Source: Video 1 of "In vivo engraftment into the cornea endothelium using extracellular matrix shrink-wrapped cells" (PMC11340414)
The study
The authors grow small patches of corneal endothelial cells on micropatterned squares of extracellular matrix protein (laminin and collagen IV), and test whether such patches can be used for cell injection in place of single cells in suspension.

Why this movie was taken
It documents the step in which the culture is cooled. Cells (bovine corneal endothelial, according to the text that cites the movie) were seeded on 200 × 200 µm matrix squares, about 5 nm thick, printed on a coverslip coated with PIPAAm, a temperature-sensitive polymer that dissolves below about 32 °C. After 24 hours of culture, warm PBS with calcium and magnesium was added and the sample was left to cool to room temperature while being filmed. Single grey panel, apparently phase contrast, with no fluorescent markers. There is no printed clock, and the frame interval is not stated. The white scale bar has no stated length; the printed squares, nominally 200 µm wide, give the scale.

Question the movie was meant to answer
What, if anything, happens to the cell patches as the sample cools, and over what time?

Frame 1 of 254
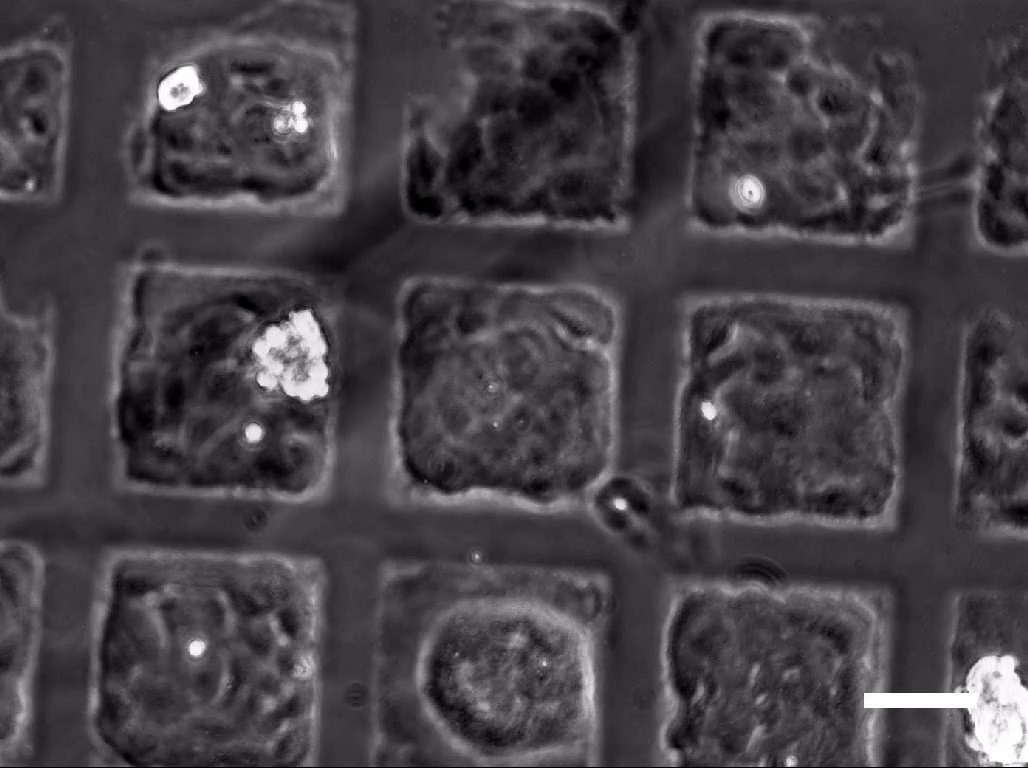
Each square is a small island of corneal endothelium, the monolayer that in the eye pumps fluid out of the stroma to keep the cornea clear. Integrins should grip the laminin and collagen IV beneath the cells, while cadherin junctions, which need the calcium in the PBS, link neighbours. Actomyosin in such sheets normally pulls inward, and adhesion to a fixed base resists that pull. Here the base is conditional: the nanometre-thin matrix rests on PIPAAm, which hydrates and dissolves below about 32 °C. Cooling therefore tests whether a patch stays put, comes away whole with its matrix, or breaks up, and how its shape responds once the anchorage weakens.

For now most patches are still anchored and spread. Their cells fill the printed squares out to nearly straight edges and leave the lanes between largely empty, so the matrix is confining adhesion. Coverage varies: two upper patches each lack a corner. The blurred streaks across the lane beside the upper-right patch lie outside the cells' focal plane, so they are not evidence of cell processes bridging neighbours. In the lowest row, one patch is already a rounded, thick-edged mound inside its square's faint outline, perhaps because it contracted early or never spread fully. The refractile clumps on some patches are probably rounded, loosely attached or dying cells.

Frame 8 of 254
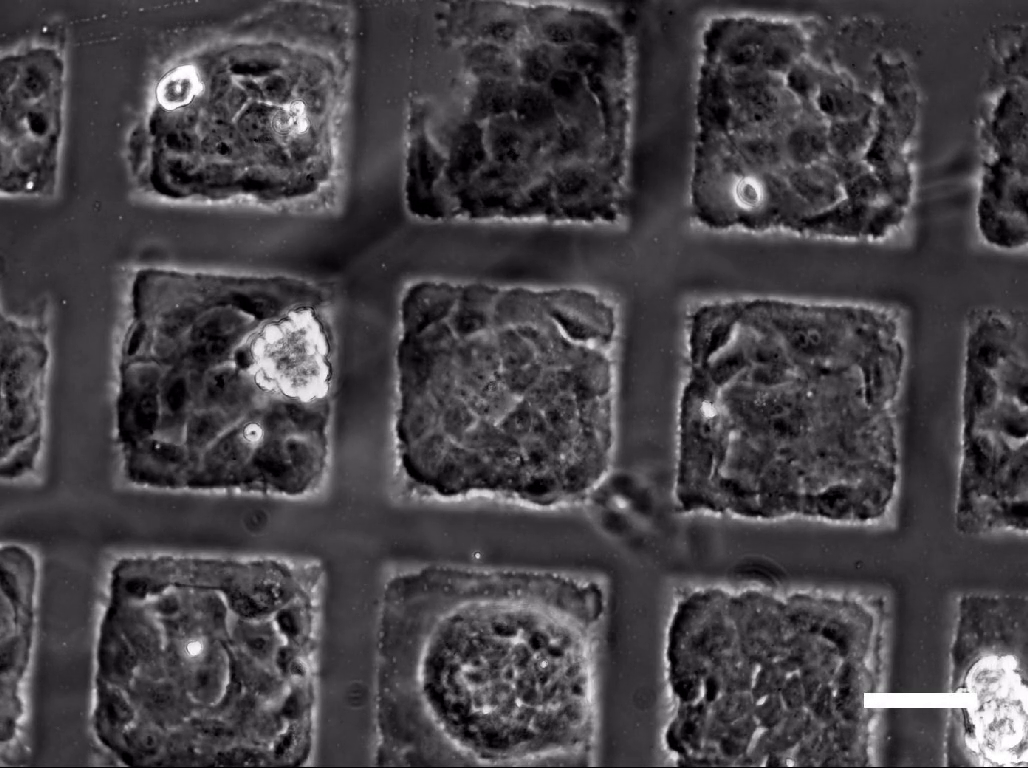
The patches are still holding on. No edge has pulled inward and no patch has shifted in its square, so the PIPAAm beneath them has probably not yet hydrated enough to weaken the anchorage, although without a temperature readout that remains a guess. The sharper detail comes from refocusing onto the cell layer, not from a cell response.

That focus does show how the tissue is built. In several patches, flattened cells meet along thin, polygonal borders, as expected of a cohesive endothelial sheet whose junctions could carry tension across the whole island. Bright gaps and ridges in other patches suggest less even contact or overlapping cells. The refractile clumps and single round cells appear to sit on top of the sheets, so they are probably poorly attached extras. The mound in the lowest row resolves into many tightly packed cells and keeps its outline, so whatever compacted it happened before filming, and it is not contracting measurably now.

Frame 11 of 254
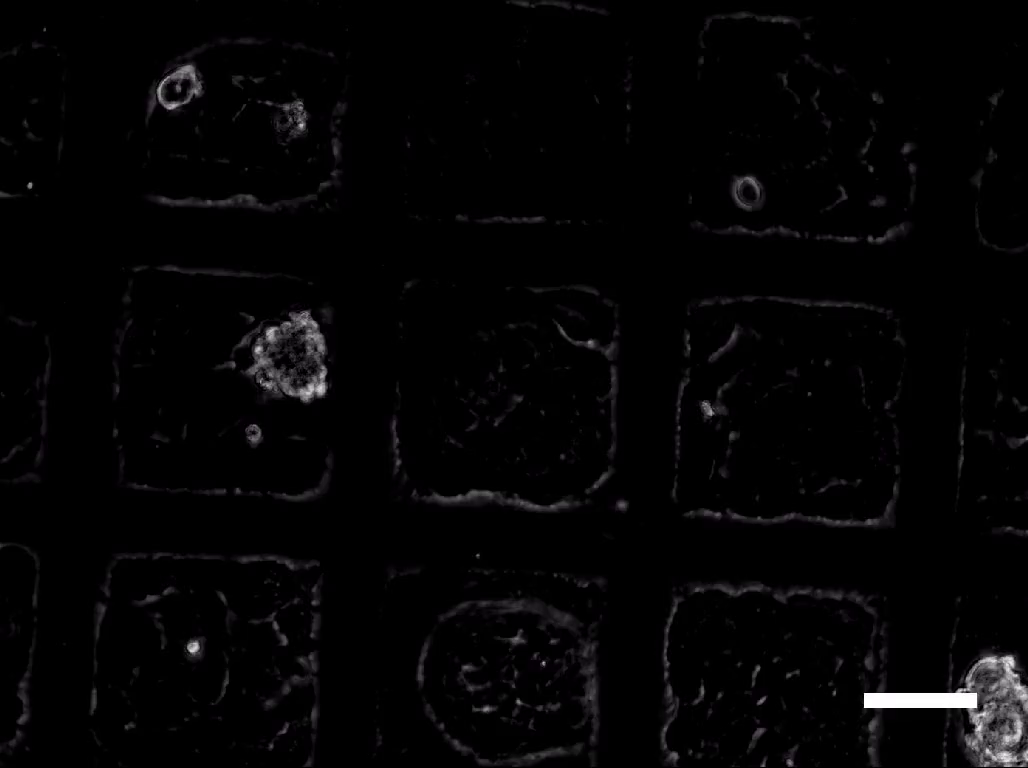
The patches are still anchored, with no sign yet of release or contraction. The straight outer borders that remain visible lie where they did before, the mound in the lowest row keeps its outline, and the rounded cells and clumps have not moved on their sheets. Adhesion to the matrix, and the matrix's hold on the PIPAAm, therefore still appear to balance whatever actomyosin tension the sheets carry.

The abrupt darkening hits cells and empty lanes alike within a single frame, so it is a change in illumination or exposure, not cell loss or polymer dissolving. What still shows is the most refractile material: thick patch rims, a few ridges between cells and the rounded cells on top. The flat cell interiors and thin junctions are now too dim to judge, so small changes inside the sheets could be missed here.

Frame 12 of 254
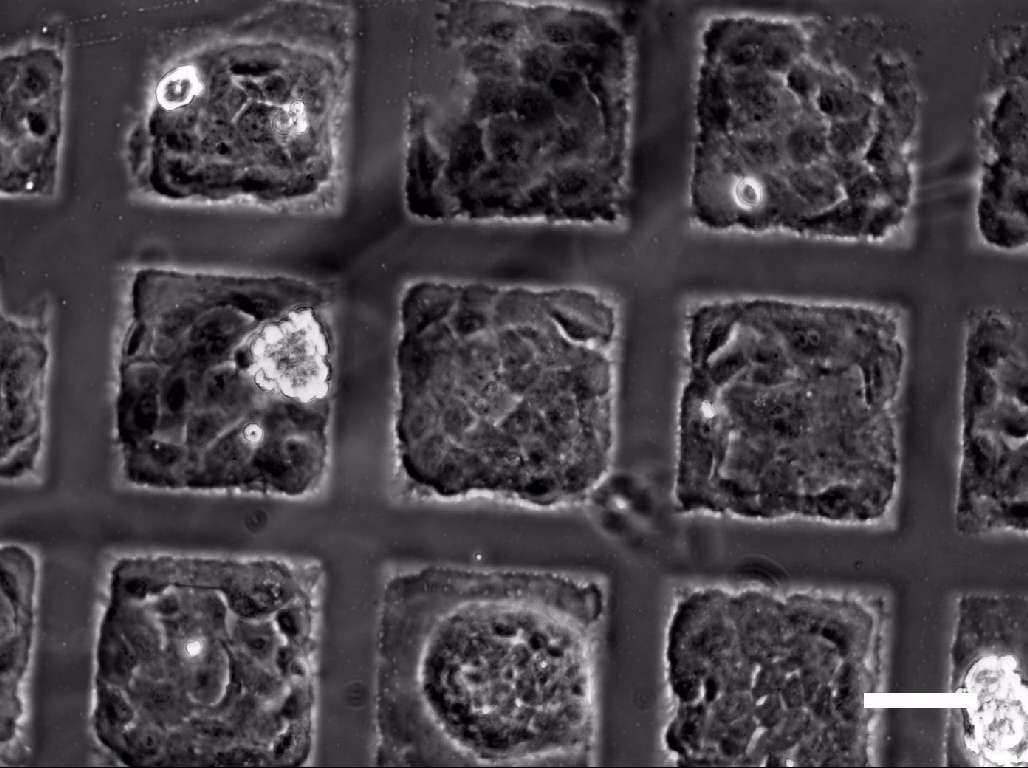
The patches remain anchored and unreleased. With the illumination restored, the sheets that were too dim to judge turn out to be intact: their outer edges still reach the printed borders, cells still meet along thin boundaries in the central patches, and the rounded cells and clumps sit where they were. Nothing contracted or peeled during the dark frame, so the matrix is probably still held by PIPAAm that has not hydrated enough to let go.

The better contrast also shows that some islands are uneven in thickness. In the upper-left patch a denser cell mass sits inside a paler, granular margin, and the lowest-row mound is surrounded by a grey layer that reaches the square's borders. A bare 5 nm matrix should be nearly invisible in phase contrast, so this layer is probably thin, spread cell material. The mound may therefore be cells piled on or within a still-attached layer, rather than a whole patch that contracted early.

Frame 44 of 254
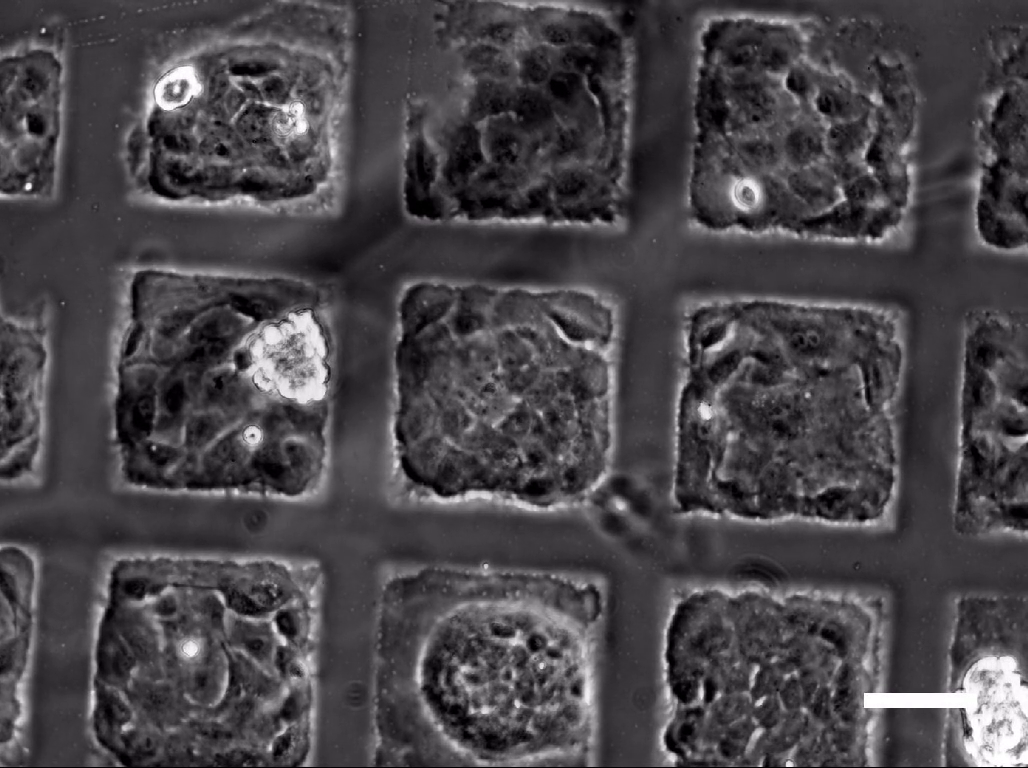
The patches are still anchored, but the cells within them are slowly remodelling. In the middle-row patch right of centre, the cells near one corner change shape across the interval: a bright gap between them lengthens and shifts, and a neighbouring cell edge becomes sharper. Smaller changes of border shape appear in the upper patches. The change is gradual and local, while the outer margins keep their positions, so it fits ordinary protrusion and retraction, or slight junctional loosening, rather than release of a whole sheet. Actomyosin is probably still active in these cells, and the matrix under them still resists its pull.

The lowest-row mound and its surrounding layer also keep their outlines, with only slight rearrangement of the dark spots inside the mound. If the PIPAAm has begun to hydrate, it has not yet freed any patch edge. The corner changes alone are too limited to count as an early sign of detachment.

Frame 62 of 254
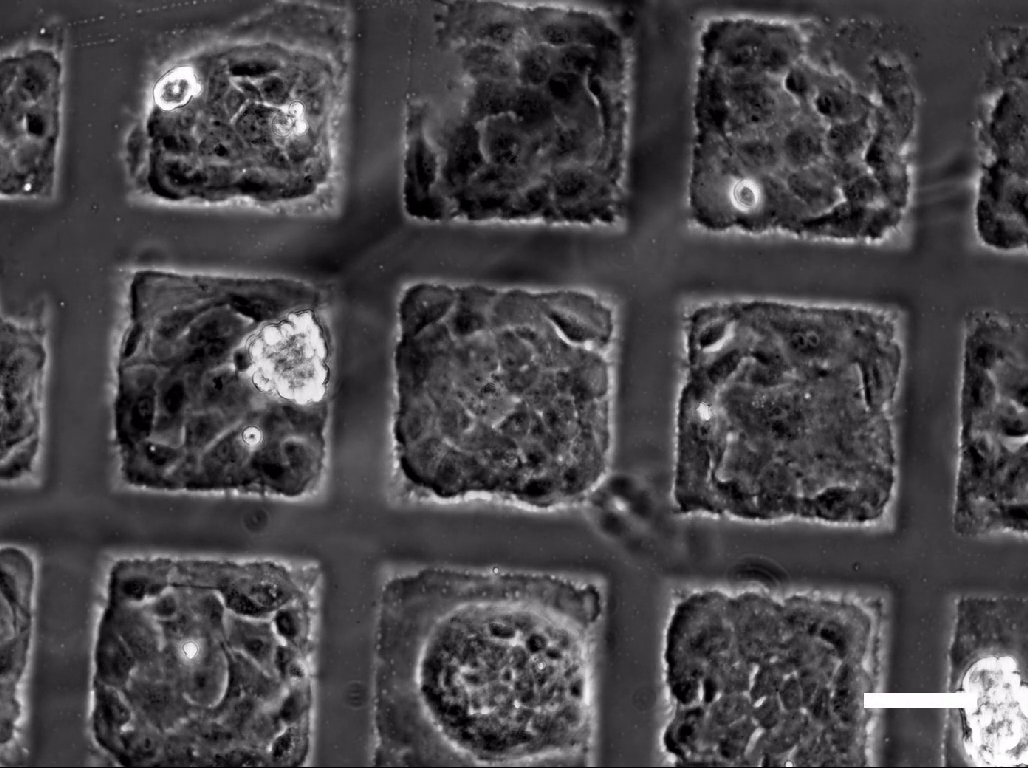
The patches are still anchored, and the slow remodelling seen earlier has neither spread nor sped up. In the middle-row patch right of centre, the bright gap still curves around the same lens-shaped corner cell, with only a slight change of outline. That fits continued small shape changes in living cells better than a sheet progressively losing its grip. The lanes between neighbours also keep their width, so no patch has pulled away from another.

The rounded cell on the upper-right patch changes its halo slightly while staying in place, probably because it is loosely attached and shifts a little in shape or tilt. The outer margins and the lowest-row mound hold their positions. Matrix anchorage therefore still withstands cell tension. Either the PIPAAm remains above its transition temperature or it has begun hydrating without yet freeing an edge; these images cannot separate the two.

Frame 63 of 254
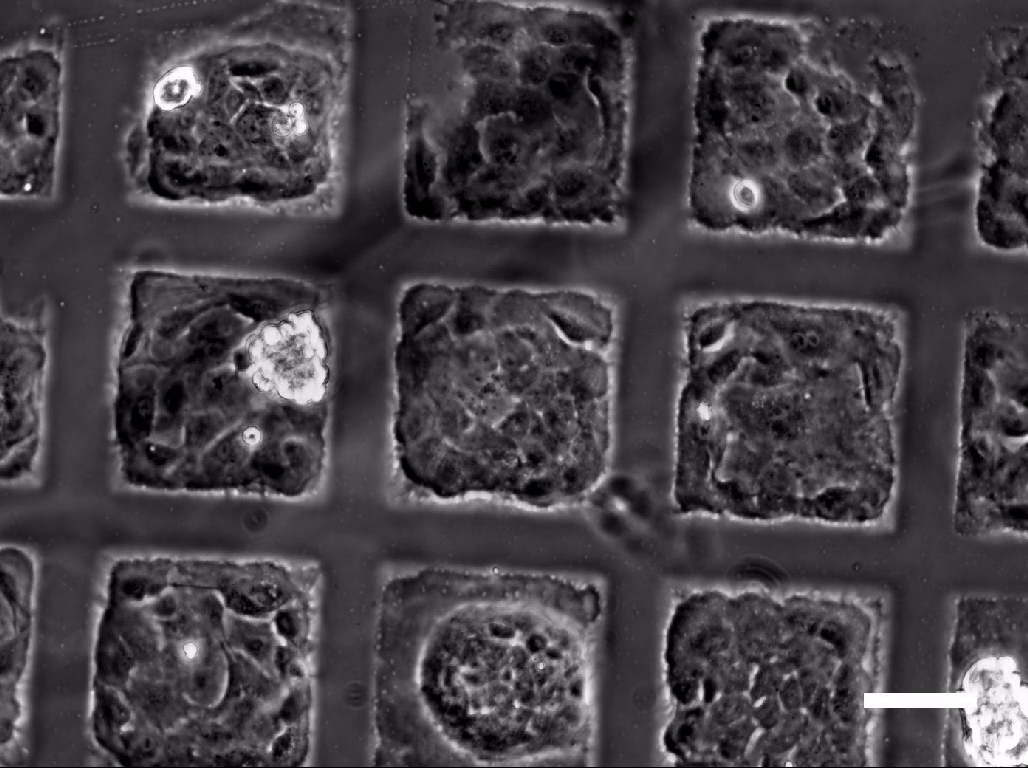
The patches did not visibly change over this single-frame step. Their margins, the borders between their cells and the mound in the lowest row all keep their positions, so the matrix still holds against the cells' tension and no edge has been freed. One frame is probably too short for the slow remodelling noted earlier to show, and its absence does not mean the cells have stopped moving.

In the lowest-row patch right of centre, the cells end in a scalloped upper and right margin slightly inside the printed border, with a thin pale strip beyond them. That margin is the same in both frames, so the cells are not retracting measurably here. They may never have covered that strip fully, or may have drawn back slightly earlier; this pair of frames cannot tell which. Further inward movement of that margin would point to weakening anchorage.

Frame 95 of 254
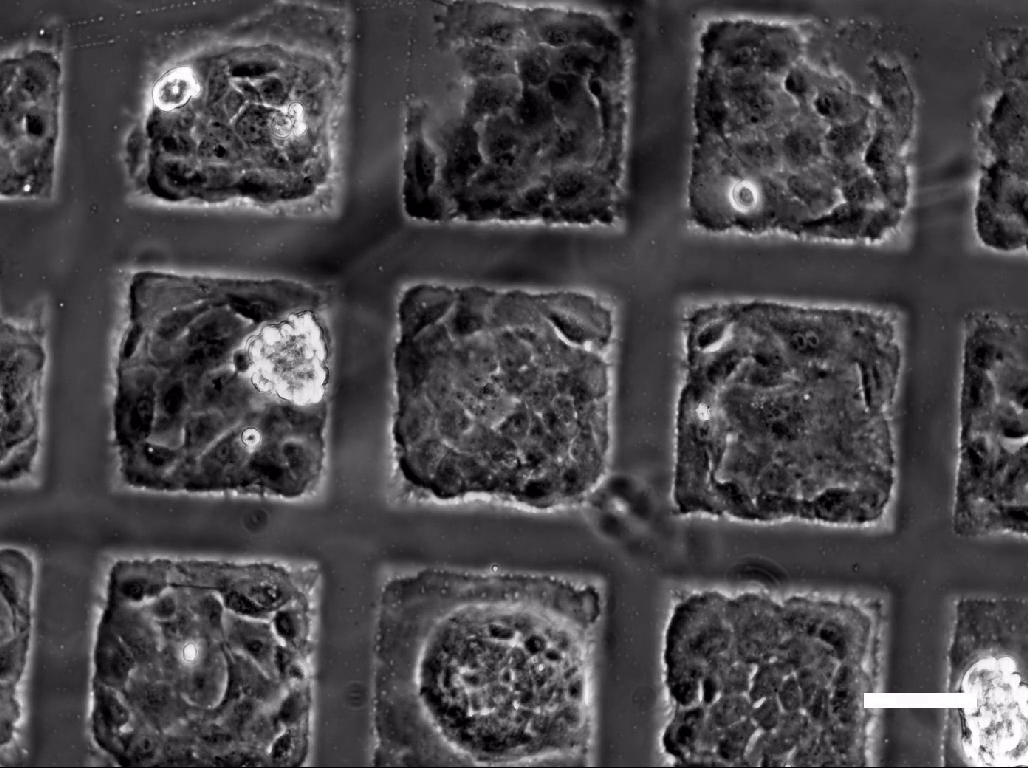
The patches are still anchored, and over these 32 frames no edge has pulled inward. The scalloped margin of the lowest-row patch right of centre, which could have shown early weakening, has not advanced and its pale strip has not widened. Neighbours keep their spacing. Cell tension is therefore not producing a slow, measurable creep of the sheets across their squares.

That would fit PIPAAm's known behaviour, since it hydrates over a narrow temperature range rather than softening steadily as it cools. The sample is probably still above that range, or water has not yet penetrated far enough beneath the matrix to free an edge.

The cells inside the sheets keep remodelling slowly. The lens-shaped corner cell and its gap in the middle-row patch now hold their form, but in the upper-middle patch dark cells shift against each other and a bright border opens between them. Such local exchange within fixed outer margins fits living cells still moving and adjusting their contacts, not loss of grip on the matrix.

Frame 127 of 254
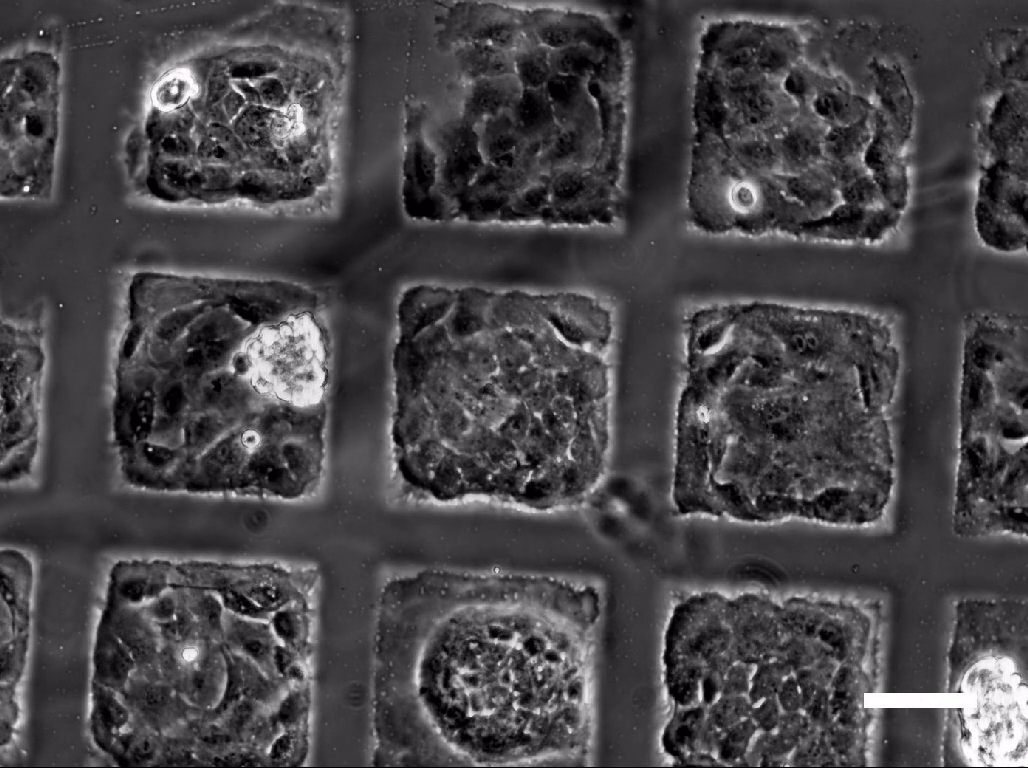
The patches are still anchored, but cells within several sheets may be thickening or drawing slightly apart at their borders. The borders grow gradually more refractile in the central patch, in the scalloped patch and between the packed cells of the mound. The gain continues a slow trend that began early in the recording and exceeds the slight sharpening of the printed borders, so focus drift explains only part of it. In phase contrast it could mean cells bulging upward or shallow clefts opening between them, probably from actomyosin tension or from cooling itself, which in other cells destabilises microtubules and alters cell shape. The response remains tentative. In the middle-left patch and the one right of centre, cell shapes change somewhat more than over the previous interval.

Whatever the cause, it has not become movement of a whole sheet. Outer margins still meet the printed borders, the scalloped margin of the lowest-row patch has not advanced, and neighbours keep their spacing. Halfway through the recording, PIPAAm has not visibly freed any edge.

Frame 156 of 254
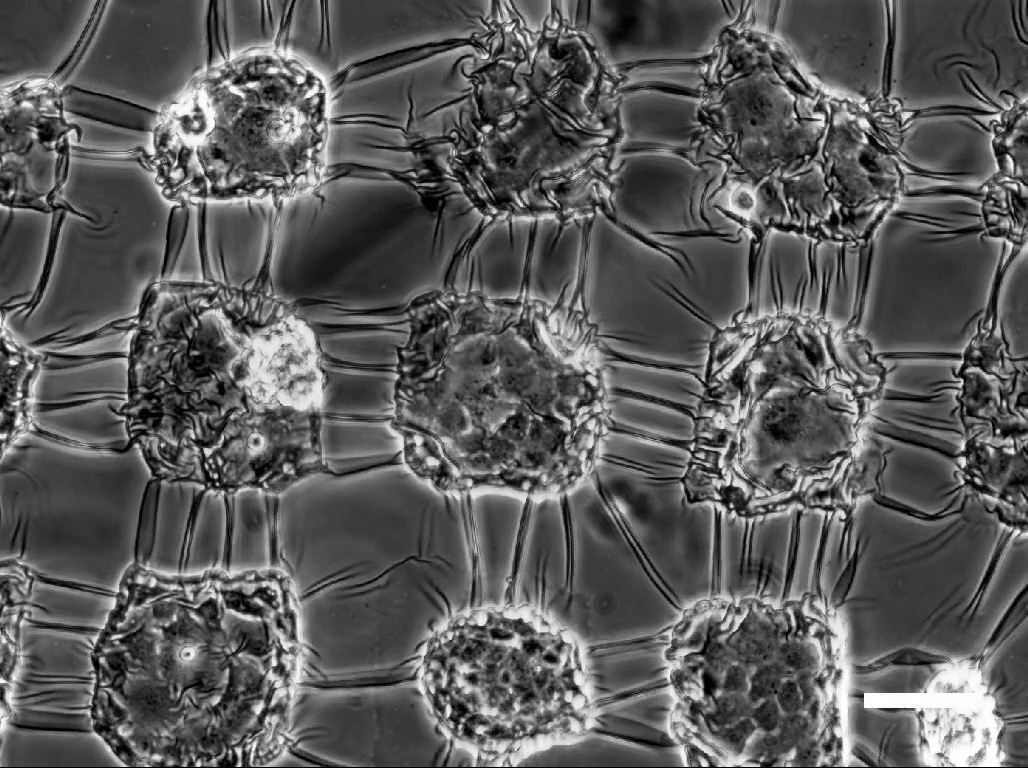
The PIPAAm has now crossed its transition, and the patches are losing their fixed base. Until about frame 137 no patch margin moved. Then, within roughly 10 frames, the cell-free lanes became finely dimpled and wrinkled at right angles to the patch edges. That probably means the polymer takes up water and swells while still held below, so it buckles before dissolving. The wrinkles then merge into fewer long folds linking neighbouring patches, perhaps drawn taut by their inward pull, though an adsorbed protein film could also contribute.

The cells respond from the edges inward. Thin layers around the lowest-row mound and scalloped patch collapse first; then corners round and margins crumple. In the middle-row patch right of centre, a crumpled rim closes around a shrinking flat core, as expected if water enters from the lanes and freed margins contract. Actomyosin tension probably contributes, but printed matrix could also recoil by itself: cell-free fibronectin strips shorten more than threefold when PIPAAm releases them (PMC5645409). Patches stay cohesive and in place, so this is partial release. The border brightening at frame 127 levelled off before the release and did not build toward it, so it was probably not an early response.

